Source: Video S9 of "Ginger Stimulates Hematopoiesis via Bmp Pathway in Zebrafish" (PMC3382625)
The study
The authors treat zebrafish embryos with ginger extract or its purified compounds and examine blood formation. They also use phenylhydrazine, a chemical that destroys red blood cells, to study recovery from anemia, and inhibitors of Bmp signalling to test whether that pathway is involved.

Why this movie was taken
It is one of a set used to count blood cells passing through the caudal artery, the part of the dorsal aorta in the tail beyond the proctodeum. The live, anaesthetised Tg(gata1:dsRed) embryo is at 5 days post-fertilization. It received phenylhydrazine (0.5 µg/ml) from 33 to 48 h post-fertilization, was washed, then was given ginger extract (2 µg/ml) plus dorsomorphin (0.1 µM, a Bmp type I receptor inhibitor) from 54 h. dsRed fluorescence, shown here as white on black, marks erythroid (red blood lineage) cells. Single panel, fluorescence microscope, 100 frames in 2.5 s (40 frames/s); filmed area about 327 × 246 µm. No labels, clock or scale bar are visible in the frames supplied; the embryo's orientation is not stated.

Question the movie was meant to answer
How many labelled cells travel through the filmed artery section under this treatment, and how fast do they move?

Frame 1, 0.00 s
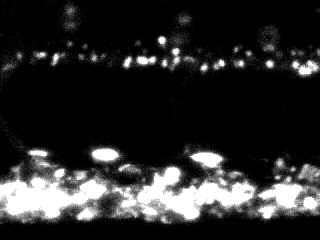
This is the trunk of the tail, where the circulation runs beside a blood-forming niche. The heart drives erythrocytes tailward through the caudal artery under the notochord, and they return through the caudal vein. Between and around these vessels at this age lies the caudal hematopoietic tissue, where progenitors expand and make erythroid cells. Phenylhydrazine destroyed red cells earlier, so circulating numbers depend on survivors and new production. Ginger extract was given to test recovery, with dorsomorphin to ask whether that effect needs Bmp receptor signalling. The count tests that output, but one embryo without its controls cannot settle it.

Gata1:dsRed cells are packed into the ventral band, probably the hematopoietic tissue and vein together; saturation merges them, so individual cells cannot be counted there. Along its dorsal edge, three separated, elongated bodies lie in line, consistent with sparse erythroid cells in the artery. The larger two are roughly 25–30 µm long, longer than one erythrocyte, so motion during exposure or adjoining cells may contribute. The wide dark zone above is probably the notochord region. The small spots dorsal to it could be transgene-expressing spinal cells or autofluorescence. Flow and speed cannot be read from one frame.

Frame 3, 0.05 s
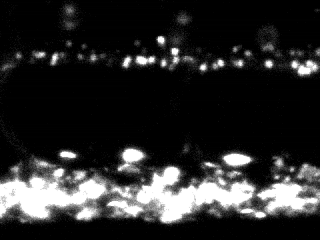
The heart is driving the three sparse erythroid cells through the caudal artery in single file. Each advances about 28–31 µm, or roughly 0.55–0.6 mm/s, and their near-equal steps suggest they are carried by the same stream. This can be only part of a heartbeat, so it is not a mean speed. At this speed a cell moves up to 15 µm per frame, so blur explains much of the elongation. The middle cell shortens and slows slightly, perhaps because it is turning. As the leading cell moves on, it uncovers a slim, nearly stationary cell beneath it, so overlap had exaggerated its earlier bulk.

Along the ventral margin, several labelled bodies shift the opposite way, most likely venous return, though crowding makes matching tentative. The rounded cell at the upper edge of the niche stays put, as expected of a resident of the hematopoietic tissue. The spots dorsal to the notochord also stay fixed, so they are not circulating cells.

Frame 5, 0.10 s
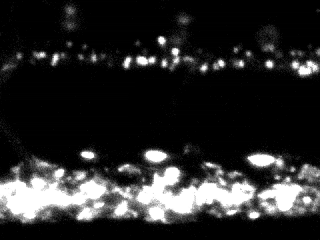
The arterial stream is slowing, probably as pressure falls away after a heart contraction, though so short an interval cannot show a full beat. The same three erythroid cells advance about 20–25 µm, or 0.4–0.5 mm/s, down from 0.55–0.6 mm/s. The trailing cell slows most, perhaps because it travels nearer the wall. No new cell enters behind it, so labelled cells remain sparse in this stretch of artery.

The middle cell flattens along the flow, consistent with turning. The leading body stays near 29 µm long although slower flow should reduce blur, so it could be two adjoining cells, which would raise the count.

Venous return is now clearer: two bodies at the ventral margin move steadily the opposite way, one at about 0.3 mm/s and the other at roughly 0.1 mm/s. Cells along the niche's upper edge, including a dim one the middle cell has just passed, stay in place, separating resident from circulating cells.

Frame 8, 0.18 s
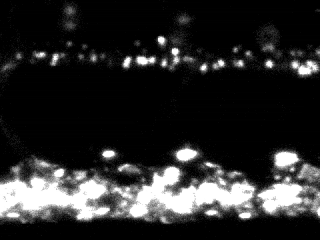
The arterial stream reaches the slow part of the beat, consistent with pressure falling between heart contractions, but it has not stopped. The trailing, middle and leading erythroid cells average about 0.3, 0.4 and 0.35 mm/s. The trailing and leading cells lose a similar amount, each about 0.15 mm/s, while the middle one holds nearly steady and is already quickening in the last step, so the three no longer share one speed. Cells nearer the axis of a vessel travel faster than those near its wall, which probably explains why the middle cell draws ahead of the trailing one. No fourth cell enters behind them.

The leading body shortens to about 24 µm and becomes deeper, which could reflect turning, less motion blur or two cells rearranging. It is also crossing a stationary cell, so its outline cannot settle the count.

The faster venous bodies also ease, from about 0.3 to roughly 0.2 mm/s, while a slower one along the ventral margin holds near 0.13 mm/s. The axial vein therefore probably feels the beat, less strongly than the artery. The resident cells of the niche hold their places.

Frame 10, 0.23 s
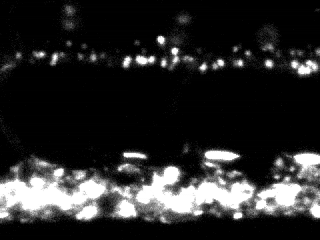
The heart has probably begun its next ejection: the arterial stream reverses its decline and accelerates, supporting the idea that the earlier slowing was the falling phase of a beat. Over the first half of the interval, the trailing and middle erythroid cells move at about 0.4 and 0.55 mm/s, then at roughly 0.65 and 0.9 mm/s, above the earlier estimates. Both lengthen and thin along the flow, the middle one to about 37 µm. Faster travel during exposure explains much of this, though alignment or turning edge-on may add to it.

The leading body also accelerates as it starts to leave the filmed section, uncovering a stationary rounded cell, so overlap had added to its depth. No labelled cell follows from upstream, leaving the count low.

Venous cells continue the opposite way at roughly 0.15–0.3 mm/s without a matching surge, again consistent with a damped pulse; niche residents stay in place.

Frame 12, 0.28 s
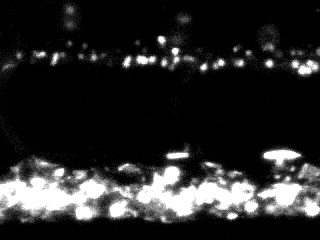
Ejection is still driving the arterial stream, which has reached its fastest speed so far and may be near the beat's peak. The trailing erythroid cell covers about 44 µm (0.9 mm/s) and the middle one about 60 µm (1.2 mm/s), with nearly equal steps in both halves, so acceleration has levelled off. Their speed ratio stays near 1.4, as it was while the stream accelerated. That supports different lanes in the same pulse, the middle cell probably nearer the axis, though local narrowing could contribute.

The leading body leaves the filmed section and no labelled cell enters, leaving two in view. The trailing cell stays about 23–25 µm long, whereas the middle body measures about 40 µm. Blur explains part of this, but the middle body could be two adjoining cells, making the count uncertain. Its ventral bulge is overlap with a stationary niche cell.

Venous bodies return at about 0.1–0.2 mm/s without a surge, while niche residents hold position.

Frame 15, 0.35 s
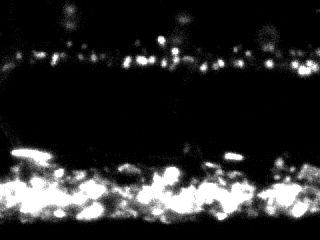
The heart's pulse appears to be past its peak where the trailing erythroid cell travels: its successive steps shrink from about 22 to 20 to 16 µm, a fall from 0.9 to 0.6 mm/s. The cell also shortens to about 19 µm, consistent with less blur. The middle body leaves the filmed section, exposing the stationary niche cell that had made its ventral bulge.

A fourth labelled body enters from upstream, the first new arrival, so the artery is sparse but still supplied. It is about 40 µm long, and its front advances roughly 35 µm in one frame, near 1.4 mm/s. That exceeds the trailing cell's speed, perhaps because it travels nearer the axis. It overlaps a stationary cell, and it could be two adjoining erythrocytes, so its speed and cell number are provisional.

Some venous cells quicken slightly, from about 0.15 to 0.2 mm/s or more, hinting that a damped pulse reaches the vein late rather than being lost. Niche residents stay put.

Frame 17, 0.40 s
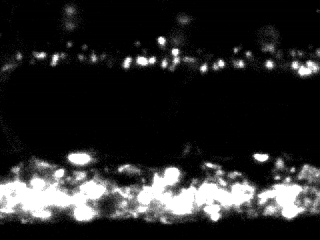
The arterial pulse is now waning along the whole filmed section, as expected when a heart contraction ends and the arterial pressure falls. The trailing erythroid cell takes steps of about 16 then 13 µm, down to roughly 0.5 mm/s. The new arrival slows more sharply, from about 29 to 20 µm per frame (1.2 to 0.8 mm/s), but remains faster, again consistent with different lanes in one stream. No further bright cell follows it.

The new arrival shortens from about 42 to 25 µm, close to its loss of travel per frame, so blur explains most of its earlier length. A single erythrocyte now looks more likely than a pair, though its greater depth suggests turning as well. It has moved clear of the stationary cell beneath it.

The vein does the opposite: its faster bodies quicken to about 0.3–0.35 mm/s while the artery slows, and a slow one along the margin stays near 0.15 mm/s. This is what a delayed, damped pulse reaching the venous side would produce. Niche residents stay put.

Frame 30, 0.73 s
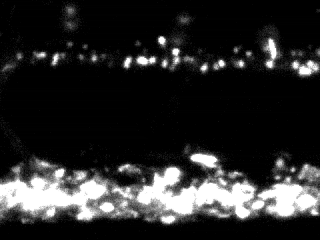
The aorta is feeding an intersegmental artery: the trailing erythroid cell leaves the main stream, turns dorsally, crosses the notochord region and passes the row of fixed spots. An almost unlabelled vessel must run there, so the dark zone is not only notochord. The cell had been the slower one, consistent with a near-wall lane from which a side branch would draw. It stays in circulation, but a count taken downstream of this branch would miss it.

The remaining bright arterial cell slows from about 0.6 to 0.28 mm/s, then rebounds to 0.6 mm/s. In the branch, the other cell also slows to about 0.24 mm/s before reaching 0.7 mm/s, so one pressure pulse probably drives both. With the earlier minimum near 0.2 s, this suggests a beat of roughly 0.5 s, about 120 per minute, close to rates read from caudal flow in anaesthetised, untreated 52 h embryos (PMC2664803). The branch cell's final lengthening along its path fits blur, perhaps with squeezing in a narrow vessel.

No new bright cell enters, but a faint body trails the remaining one at about 0.3–0.5 mm/s, weakly labelled or out of focus. The faster venous bodies peak at about 0.35 mm/s near 0.45 s and fall to about 0.2–0.25 mm/s by 0.7 s, a pulse later and smaller than the artery's; one marginal body stays near 0.14 mm/s.

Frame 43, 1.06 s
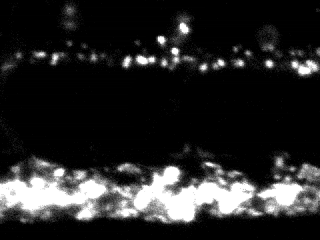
The trunk's segmental circuit now carries the diverted erythroid cell through a loop separate from the axial artery. The cell climbs to the dorsal edge, turns sharply headward along what is probably the dorsal longitudinal anastomotic vessel, opposite to aortic flow, then turns ventrally about 90 µm away. The second vertical vessel is probably an intersegmental vein, which would return it to the caudal vein, though it has not yet crossed back. It slows from about 0.75 to 0.45 and then 0.2 mm/s and becomes compact, consistent with a pulse fading in a small vessel and less blur.

The arterial cell keeps accelerating to about 0.9–0.95 mm/s and exits, fitting the expected ejection peak near 0.8 s and a beat of roughly 0.5 s. No bright cell replaces it. Faint bodies seem to follow at about 0.65, then 0.4 mm/s; they could be weakly labelled or out-of-focus cells, so a count of bright cells may be low. Niche residents stay put while bodies along the venous margin keep shifting.

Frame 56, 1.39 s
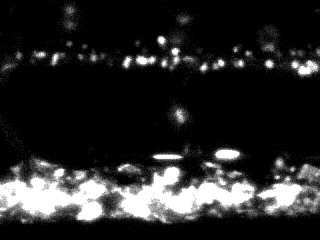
The segmental circuit is returning its erythroid cell toward the caudal vein: it descends past the dorsal spots and across the notochord region, supporting the intersegmental vein reading, though it has not yet joined the vein. It starts at about 0.17 mm/s, runs near 0.28 mm/s, then reaches roughly 0.5 mm/s. Its late dimming and softening suggest it is passing out of focus.

A new ejection meanwhile carries two bright erythroid bodies into the artery, ending a gap in bright arrivals of more than 0.8 s. Supply is therefore sparse and uneven. The first body enters near 1.21 s and reaches about 1.7 mm/s, the fastest travel so far, before falling to about 0.7 mm/s. The thinner one follows about 0.05 s later, peaks at a similar speed and falls only to about 1.0 mm/s, so it gains on the first and probably runs nearer the axis. Both shorten as they slow, as blur would predict; the thin one may be a flattened erythrocyte seen edge-on.

This peak, near 1.2–1.3 s, fits a beat of about 0.5 s. The branch cell speeds up while the artery slows, consistent with a delayed pulse reaching the venous side. One venous body returns at roughly 0.3 mm/s; niche residents stay put.

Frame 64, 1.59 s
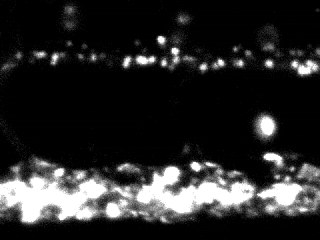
The segmental circuit is working at both ends: one erythroid cell returns to the ventral vessels as another leaves the artery. The thicker arterial cell slows from about 0.6 to 0.1 mm/s, turns dorsally at the same branch as the earlier cell, then climbs at 0.3–0.45 mm/s. It had the slower, more dorsal path, so two such diversions strengthen the idea that a side branch draws from the near-wall stream. The near-stall probably reflects the turn at the branch mouth, possibly with movement in depth. Its broad, soft outline could be defocus or a face-on orientation.

The thinner cell passes beneath the branch mouth, slowing from 0.8 to 0.4 mm/s as ejection fades, and ends over a stationary cell. Meanwhile, the descending cell slows from about 0.43 to 0.15 mm/s, crosses the artery's level and reaches the niche's upper edge in sharper focus. This supports an intersegmental vein, although entry into the caudal vein is not yet visible. No bright arterial cell follows; one venous body continues at about 0.14 mm/s.

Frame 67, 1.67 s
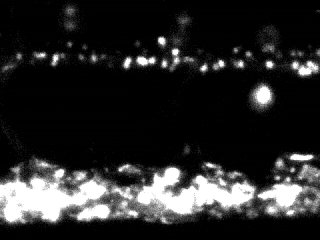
The segmental circuit appears to complete its loop: the returning erythroid cell sinks through the niche's upper edge at about 0.2 mm/s and merges with the bright ventral band. This is the expected end of an intersegmental vein draining into the caudal vein, although saturation hides the entry itself.

The heart has probably begun another ejection. The thin arterial cell creeps at about 0.3 mm/s, then reaches 0.55 mm/s as it lengthens to roughly 24 µm, consistent with blur and perhaps an edge-on orientation. It uncovers the stationary cell beneath it. This minimum, near 1.6 s, follows the earlier ones at a spacing that fits a beat of about 0.5 s.

The branch cell climbs steadily at about 0.4 mm/s without yet sharing that surge, suggesting that the side branch lags or smooths the pulse. Its wide halo suggests defocus. Venous bodies return at about 0.15–0.25 mm/s, and no bright arterial cell follows, so supply remains sparse.

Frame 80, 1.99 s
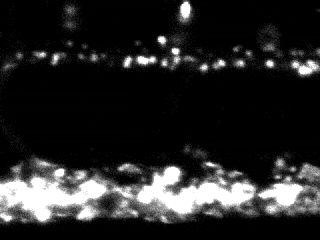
The segmental circuit carries a second erythroid cell along the same route: it climbs the intersegmental artery, turns headward along the probable dorsal longitudinal anastomotic vessel, then turns ventrally about 85 µm away into the vessel the first cell used. The repeat makes this an established artery-to-vein loop rather than a one-off diversion. The cell quickens from about 0.5 to 0.9 mm/s near 1.75 s, then fades through 0.6 and 0.5 to 0.2 mm/s. It therefore does share the surge that I thought its branch smoothed, with only a short delay. It stretches obliquely at peak speed and is compact when slow, as blur predicts.

The thin arterial cell exits and no bright cell replaces it. A faint body may pass at about 0.85, 0.6 then 0.4 mm/s, consistent with ejection waning. One venous body quickens from about 0.1 to 0.25 mm/s near 1.9 s, then slows, supporting a later, damped venous pulse. Niche residents stay put.

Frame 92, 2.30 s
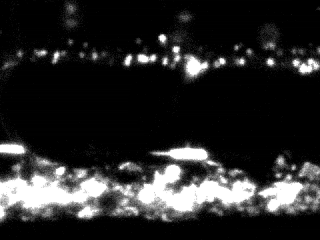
The heart's next ejection brings bright erythroid cells back to the caudal artery. A fast body enters near 2.15 s and travels at about 1.2, 1.6 and then 1.35 mm/s, putting peak flow near 2.25 s; this again fits a beat of about 0.5 s. A second body follows by 2.30 s, so bright arrivals again come close together after a gap. The first body's main part is about 39 µm long, which blur could explain in one cell, but its thin trailing extension could be a second cell edge-on, so the count is provisional.

In the probable intersegmental vein, the second looping cell slows from about 0.2 to 0.1 mm/s near 2.15 s, then accelerates to between 0.3 and 0.4 mm/s as it reaches the notochord region. The pulse therefore still reaches the return limb, smaller than in the artery and with little resolvable delay here. The whole tail shifts dorsally by about 4 µm between 2.15 and 2.27 s, a slight body or stage movement, so the looping cell's speed is approximate and the niche residents move only with the tissue around them. One axial venous body continues at about 0.15–0.2 mm/s, more strongly damped.

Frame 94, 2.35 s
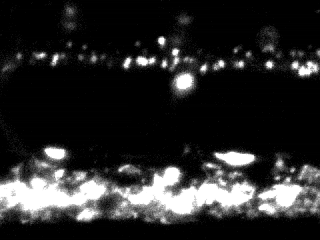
The arterial pulse is past its peak, so the newly arrived erythroid cells are slowing as they cross the filmed section. The leading body's front drops from about 1.05 to 0.9 mm/s, and the second body, now fully in view, from about 1.0 to 0.65 mm/s. The second shortens from about 29 to 21 µm, as less blur predicts, so it is probably one cell. In the leading body the thin trailing part moves at about 1.3 mm/s and closes on the main part, cutting total length from roughly 58 to 41 µm. That is more than reduced blur alone should remove, favouring a second, edge-on cell in a faster lane. A brief ventral bulge was overlap with a stationary slim cell.

The looping cell descends the probable intersegmental vein at about 0.3–0.35 mm/s relative to the tissue while the artery slows. Its rounded, haloed outline suggests defocus. One axial venous body returns at roughly 0.1 mm/s. The tail settles back ventrally by about 2.5 µm, and niche residents move only with it.

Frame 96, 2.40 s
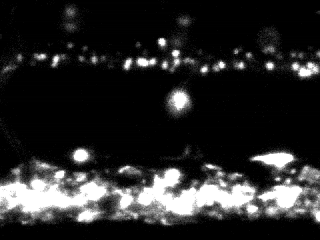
The arterial pulse keeps waning, though not equally for each erythroid cell. The second body slows from about 0.6 to 0.4 mm/s and shortens from about 21 µm to a round 15 µm, confirming that it is probably one cell whose length was largely blur and orientation. The leading body holds near 0.75 mm/s, so it draws ahead, again consistent with a lane nearer the axis. It stays about 41–43 µm long with its thin tail now travelling at the same speed. That is too long for blur alone and still favours two cells, although overlap with a stationary niche cell adds the late ventral bulge. No bright cell follows.

The looping cell descends the probable intersegmental vein at nearly 0.4 mm/s relative to the tissue, no slower than before while the artery slows. This fits a delayed pulse in the return limb, though the gain is small. Its core shrinks within a wider halo, as if moving in depth across the notochord region, much as the first looping cell did. One venous body returns at about 0.3 mm/s; niche residents keep their places in the tissue.

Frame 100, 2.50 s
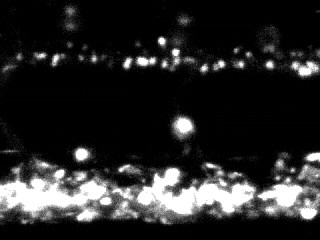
The falling arterial pulse now affects neighbouring erythroid cells very differently. The second body stops within one frame, moving barely 1 µm over the interval, while the trailing edge of the leading body slows from about 0.7 to 0.35 mm/s as it leaves. Faint bodies pass downstream at about 0.65, then 0.45 mm/s, and in the last frame a thin labelled streak enters upstream and advances at roughly 0.6 mm/s, so the artery has not stalled as a whole. The stopped cell is round and lies within about 1–2 µm of the stream's midline as seen from the side. If it is held by the wall, it must touch the near or far wall; brief adhesion or a branch mouth hidden in depth are guesses, and no turn is seen.

The looping cell slows from about 0.4 to 0.15 mm/s as it nears the artery's level, so the decline reaches the return limb. Its halo narrows, as if returning to focus. Venous bodies continue at about 0.1–0.25 mm/s, and niche residents keep their places.

About eight bright bodies used this stretch in 2.5 s, a provisional count because some may be pairs and faint cells are missed. On its own, it cannot show what dorsomorphin changed.

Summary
The heart drives gata1:dsRed erythroid cells tailward through the caudal artery in pulses, while venous cells return headward beside stationary cells of the hematopoietic niche. Three cells slowed over 0–0.18 s, then accelerated to a peak near 0.28 s. Later peaks near 0.8, 1.25, 1.75 and 2.25 s suggest a beat of about 0.5 s. Axial venous cells follow the same rhythm, more weakly and roughly 0.15 s later. A fourth bright body entered by 0.35 s; none followed for over 0.8 s, until two arrived by 1.39 s and two more by 2.30 s.

Two cells left the artery at the same dorsal branch (by 0.73 and 1.59 s). Each crossed the notochord region, ran headward along a probable dorsal longitudinal vessel and turned ventrally. The first appeared to rejoin the ventral vessels by 1.67 s; the second was still descending at 2.50 s, when one arterial cell had stopped while others flowed on. The niche's residents kept their places, apart from a tail movement of a few micrometres after 2.15 s, and no cell was seen to be born, released or destroyed.

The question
The movie answers this partly. About eight bright bodies used the section in 2.5 s: three present at 0 s and five later entrants, or about two entries per second. Seven reached the side branch and two diverted, so the count depends on where it is taken. Possible pairs, faint bodies and a thin streak entering upstream at 2.50 s make it provisional.

Speed follows the beat: mostly 0.25–0.4 mm/s in troughs (0.18, 0.65, 1.6 s) and 0.9–1.7 mm/s at peaks (0.28, 1.25, 2.25 s), with one stop at 2.50 s. Other embryos whose red cells were depleted kept a normal caudal artery flow (PMC10721208), so speed need not report anemia.

In the companion movies at the same age, counted the same way, the anemic embryo without ginger had about six entries in 2.5 s, and the one given ginger alone had about ten bright entries plus many dim ones. The untreated artery is almost continuously filled. Five entries here lie nearer the anemic embryo, as expected if dorsomorphin blunts ginger's effect. With one embryo each, different brightness and uneven supply, this is only suggestive.

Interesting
1. Both diverted cells had been slower than a neighbour, and the second also ran more dorsally. The branch may draw from the near-wall stream, so it could receive fewer cells when red cells are scarce; in a model of younger trunk vessels, narrowing of the intersegmental arteries itself restricts red-cell entry (PMC10721208). The route is well supported; the selection is a guess from two cells. Longer, faster recordings with labelled endothelium could relate lane to route.

2. The axial vein kept a reduced, delayed pulse, and at one point along it roughly a dozen bodies returned in the first 1.9 s, well above the arterial entries. Cells probably travel in clusters, so an earlier cluster may be returning; cells joining the vein from the niche are another possibility, though none was seen doing so. Either way, 2.5 s of arterial flow is a small sample of the circulating pool. Minute-long recordings counting artery and vein together would tell these apart.

3. Faint bodies passed through the artery near 0.6, 1.0, 1.9 and 2.5 s. They could be erythroid cells with little dsRed, perhaps newly made, or bright cells out of focus. Confidence is low. Volumetric imaging, plus sorting dim and bright cells for staging, would separate these and show whether bright-cell counts underestimate recovery.

